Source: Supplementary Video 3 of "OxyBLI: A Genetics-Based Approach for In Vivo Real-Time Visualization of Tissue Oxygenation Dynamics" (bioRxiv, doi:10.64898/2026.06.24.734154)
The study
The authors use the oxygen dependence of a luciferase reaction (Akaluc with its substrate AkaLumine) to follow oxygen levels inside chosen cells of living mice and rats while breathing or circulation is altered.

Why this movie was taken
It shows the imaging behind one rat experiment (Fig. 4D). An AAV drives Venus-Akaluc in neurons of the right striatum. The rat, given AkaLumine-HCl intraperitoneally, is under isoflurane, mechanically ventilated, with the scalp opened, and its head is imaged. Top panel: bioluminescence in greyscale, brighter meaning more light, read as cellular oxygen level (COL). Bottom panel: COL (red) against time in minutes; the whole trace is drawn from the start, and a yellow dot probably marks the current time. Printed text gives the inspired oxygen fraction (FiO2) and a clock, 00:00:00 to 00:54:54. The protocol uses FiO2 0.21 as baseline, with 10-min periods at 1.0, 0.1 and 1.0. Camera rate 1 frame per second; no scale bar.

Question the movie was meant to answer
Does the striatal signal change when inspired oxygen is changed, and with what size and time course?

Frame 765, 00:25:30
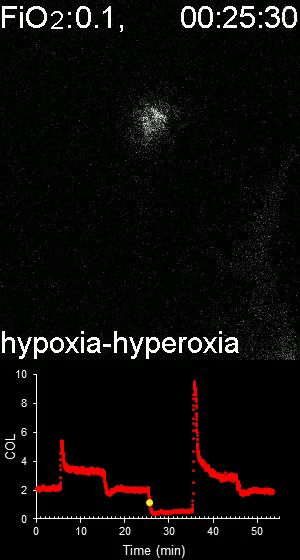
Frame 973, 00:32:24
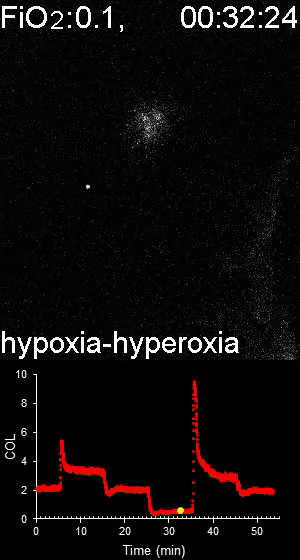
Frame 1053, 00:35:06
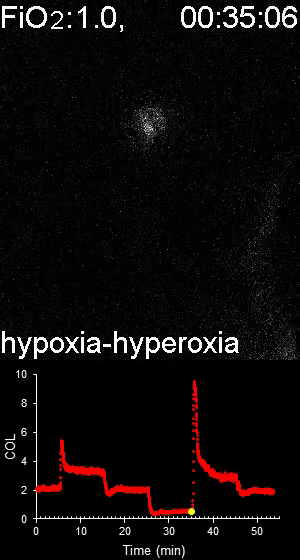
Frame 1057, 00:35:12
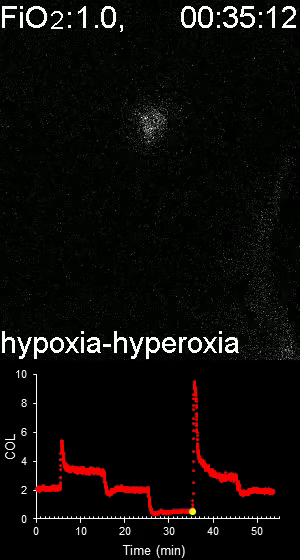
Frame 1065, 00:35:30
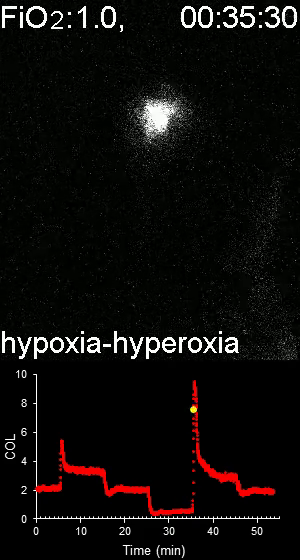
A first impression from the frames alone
Two neighbouring parts of one patch respond very differently to oxygen. In air the two parts are similarly bright. In hypoxia the bright core disappears and the remaining light is redistributed toward the flank, which keeps almost two thirds of its air level while the core part keeps about a fifth. On reoxygenation the core part rises more than tenfold and the flank only about twofold, so the bright centre shifts back. One dimmer-to-brighter scaling of a uniform oxygen sensor cannot do this. The flank could hold neurons with higher or buffered oxygen, or oxygen-independent light. Another possibility is superficial neurons along the injection track, under the opened scalp, receiving some oxygen from room air, which would stay fixed whatever the rat breathes. That last idea is a guess, but it predicts the weak response in both directions. A single COL value hides this difference.

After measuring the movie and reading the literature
Rat brain glow has two differently responding parts
In one rat, the glow over the brain is two adjoining areas of light, one that follows inspired oxygen strongly and one that changes little and levels off; what makes the second area different, stray light or other cells, was not tested.

First, what is missing: no test of cause could be run. That needs the Doppler laser off, an animal without Akaluc, a spectrum or histology. There is also only one rat and one hypoxia period.

The first reader's observation holds in this movie. In 10% oxygen the core keeps 0.261±0.003 of its air light and the flank 0.668±0.005. Pixels equally bright in air separate threefold in hypoxia, so no display curve on one uniform sensor explains it. Movement is below half a pixel, and another glow in the field stays at 0.997.

The geometry is better described as two plateaus on either side of a straight narrow line. On the core side 47 of 49 blocks fall below 0.35 in hypoxia; on the flank 0 of 45 do, and 42 of 45 stay above 0.5.

Because the core clips, I compared unsaturated halos. The core side goes to 0.22 in hypoxia, 1.87 in oxygen and 4.43 at the overshoot. The flank goes to 0.63, 1.34 and 1.38. Overshoot well above the plateau occurs in 49 of 49 core-side blocks and 3 of 45 flank blocks. A fixed light or fixed air supply plus a share of the core response would have reached about 2.5, so the reader's room-air idea fails in its simple form.

My leading account, about 45% and inferred, is light not limited by cellular oxygen and filtered by haemoglobin, perhaps from the Doppler fibre placed opposite the reporter. Several results go against it or fail to help. The filters should block the laser. The flank lags in 5 of 5 transitions, rises included, so the delay I first took as desaturation is not specific. It lacks the undershoot seen in SpO2 and any drop when blood flow doubles. A faint tail on the flank side follows oxygen strongly. Reporter cells with capped oxygen remain possible, about 20-27%.

The paper's figures of rat COL that I opened (4-8, 11, 12) show single traces. The published curve is 0.85 core side and 0.10 flank, so it is little affected. The one mouse striatum movie does not show the split, though it is coarse. The nearest paper opened, PMC3723249, reports luciferase light falling in ischaemia and rebounding, without such a map; searches found none.

The deciding experiment is the same rat with laser off, then laser on before substrate, registered to a skull photograph.

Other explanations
1. Akaluc cells with a different local oxygen supply (superficial or across the midline), about 27%. For: flank responds and is capped. Against: one oxygen level with one saturating curve fitted to hypoxia predicts about 1.07 when R is 1.65, but 1.34 is seen (the calculation is mine); AAV on the right only. No rat section in the supplement figure I opened.
2. One reporter source seen through two blood beds, about 15%. Against: would need absorption to cancel a 4-fold overshoot on one side only.
3. Constant light plus a share of the core response, about 5%. Predicts about 2.5 at the overshoot; seen 1.23±0.06 to 1.38±0.04.
4. Room air feeding superficial neurons, about 5%. The fixed-supply form fails the same overshoot test; other forms are untested.
5. Clipping, codec or movement, about 3%. Matched halos, the 0.997 control and registration speak against.

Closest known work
Nearest opened: PMC3723249 (passages): luciferase light from xenografts falls with hypoxia or tourniquet and exceeds baseline on reperfusion. Same oxygen principle; it does not, in the passages read, show two adjoining areas with different ceilings. PMC12221400 (passages): review of GeNL hypoxic pockets in mouse cortex; uneven bioluminescent oxygen signal, but small and transient. PMC5855713 (two passages only): haemoglobin imaging of exposed rat brain under changing FiO2, no luciferase. PMC7666294 opened, no match. PMC7660630 not opened, abstract only: AkaLumine hepatic background. Left as new: only the description, in one rat, of a two-plateau response map; not a new mechanism.

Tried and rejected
Uniform scaling through any monotone display curve. Movement. Display auto-scaling (control 0.997). Constant plus scaled core. Lag as proof of desaturation: withdrawn, because rises lag too. Core peak values: not used, clipped; EMCCD inversion fits noise only approximately. Laser flicker: same noise both sides (CV 0.079, 0.080), uninformative. My first label "artefact" was withdrawn since no test identified the cause.

